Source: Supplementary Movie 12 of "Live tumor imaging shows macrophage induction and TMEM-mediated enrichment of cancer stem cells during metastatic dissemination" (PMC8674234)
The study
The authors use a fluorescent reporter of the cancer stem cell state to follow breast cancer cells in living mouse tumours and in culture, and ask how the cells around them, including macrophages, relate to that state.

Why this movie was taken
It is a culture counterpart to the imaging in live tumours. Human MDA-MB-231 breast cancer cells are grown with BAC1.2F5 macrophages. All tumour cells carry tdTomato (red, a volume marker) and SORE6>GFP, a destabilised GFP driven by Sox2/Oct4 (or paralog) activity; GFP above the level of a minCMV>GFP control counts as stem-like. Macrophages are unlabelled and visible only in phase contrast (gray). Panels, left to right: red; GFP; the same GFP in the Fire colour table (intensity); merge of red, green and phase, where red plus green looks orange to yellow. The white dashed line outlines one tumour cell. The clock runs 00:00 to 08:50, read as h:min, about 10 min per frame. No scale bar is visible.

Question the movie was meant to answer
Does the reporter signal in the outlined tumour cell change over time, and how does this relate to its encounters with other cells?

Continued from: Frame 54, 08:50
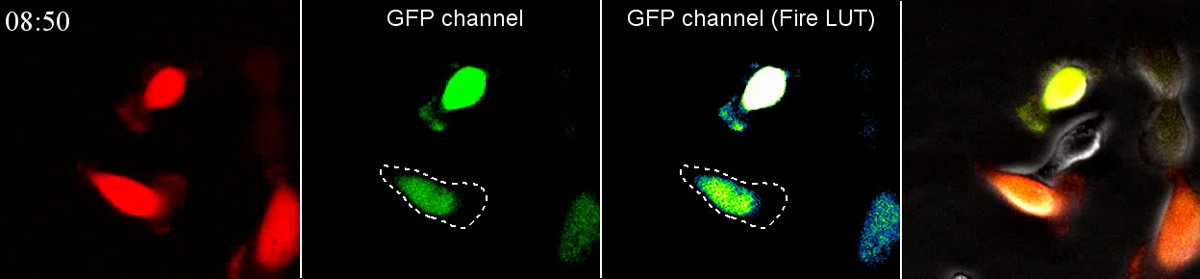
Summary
MDA-MB-231 tumour cells migrate by alternating protrusion and contraction, while a BAC1.2F5 macrophage repeatedly grips and releases them. SORE6>GFP reports recent Sox2/Oct4-type activity, but a thicker cell body also looks brighter. At 00:00 the outlined tumour cell is isolated, spread and reporter-low. An unlabelled cell, very likely a macrophage, arrives by 00:40 and makes firm contact by 01:30. The tumour cell moves away from about 03:00, but the macrophage stays tethered and closes in by 04:10. Reporter signal swings with shape, rising as the cell compacts (01:10, 03:10, 04:40, 05:50) and falling as it spreads (01:50, 04:10, 05:30). Beneath the swings it climbs gradually and is highest at 08:50. The macrophage visits the strongly reporter-positive cell (06:00–06:20), returns to broad contact by 07:30, lets go by 08:10–08:20 and reattaches by 08:50. The dim neighbour rounds up from 05:40 and very probably divides at about 06:50. From 07:40 the outlined cell keeps one front and, by 08:50, a pointed rear.

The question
Yes for the change, only partly for its cause. The outlined cell's SORE6>GFP rises about eightfold on the display from 00:00 to 08:50, but cell shape and black-level clipping inflate that figure. Compared at nearly equal projected area, the mean goes from about 30–35 (of 255) at 02:20–02:50 to 40 at 04:10, 54 at 05:00 and 72–79 at 07:40–08:20. That is a gain of roughly twofold, about 16% per hour, while tdTomato at the same area stays level. The fast jumps are mostly thickness; the slow climb probably is not. It becomes clear some 2–4 hours after firm contact, as a delayed promoter response would, and it holds through brief losses of contact. Timing does not establish cause: the cell was never seen at these areas before the macrophage arrived, there is no contact-free control, the strongly positive cell is also nearby, and crossing of the minCMV threshold is not shown.

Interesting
The macrophage re-engages after its hold weakens or breaks (04:10, 07:30, 08:40–08:50). This could mean that it keeps sensing this tumour cell, although crowding or chance remains possible. I am confident of the returns but not of attraction. Tracking many pairs, with CSF1R or adhesion blocked, would test this.

Contact does not simply stop the tumour cell's protrusion: the front facing the macrophage collapses at 01:40, yet a new protrusion forms beside the contact at 07:30. Local Rac activity may depend on contact geometry or adhesion. I am moderately sure of the pattern and unsure of the mechanism; a Rac biosensor with macrophage-sized beads as a control would help.

Reporter brightness has two time scales. Within 10 minutes it follows shape, as the strongly positive cell's tdTomato and the rounding dim neighbour's GFP also do; over hours it climbs at constant area. I am fairly sure of both, less sure of the size of the gain because tdTomato is partly saturated. Unsaturated GFP/tdTomato ratios from confocal volumes, alongside a minCMV control, would settle it.

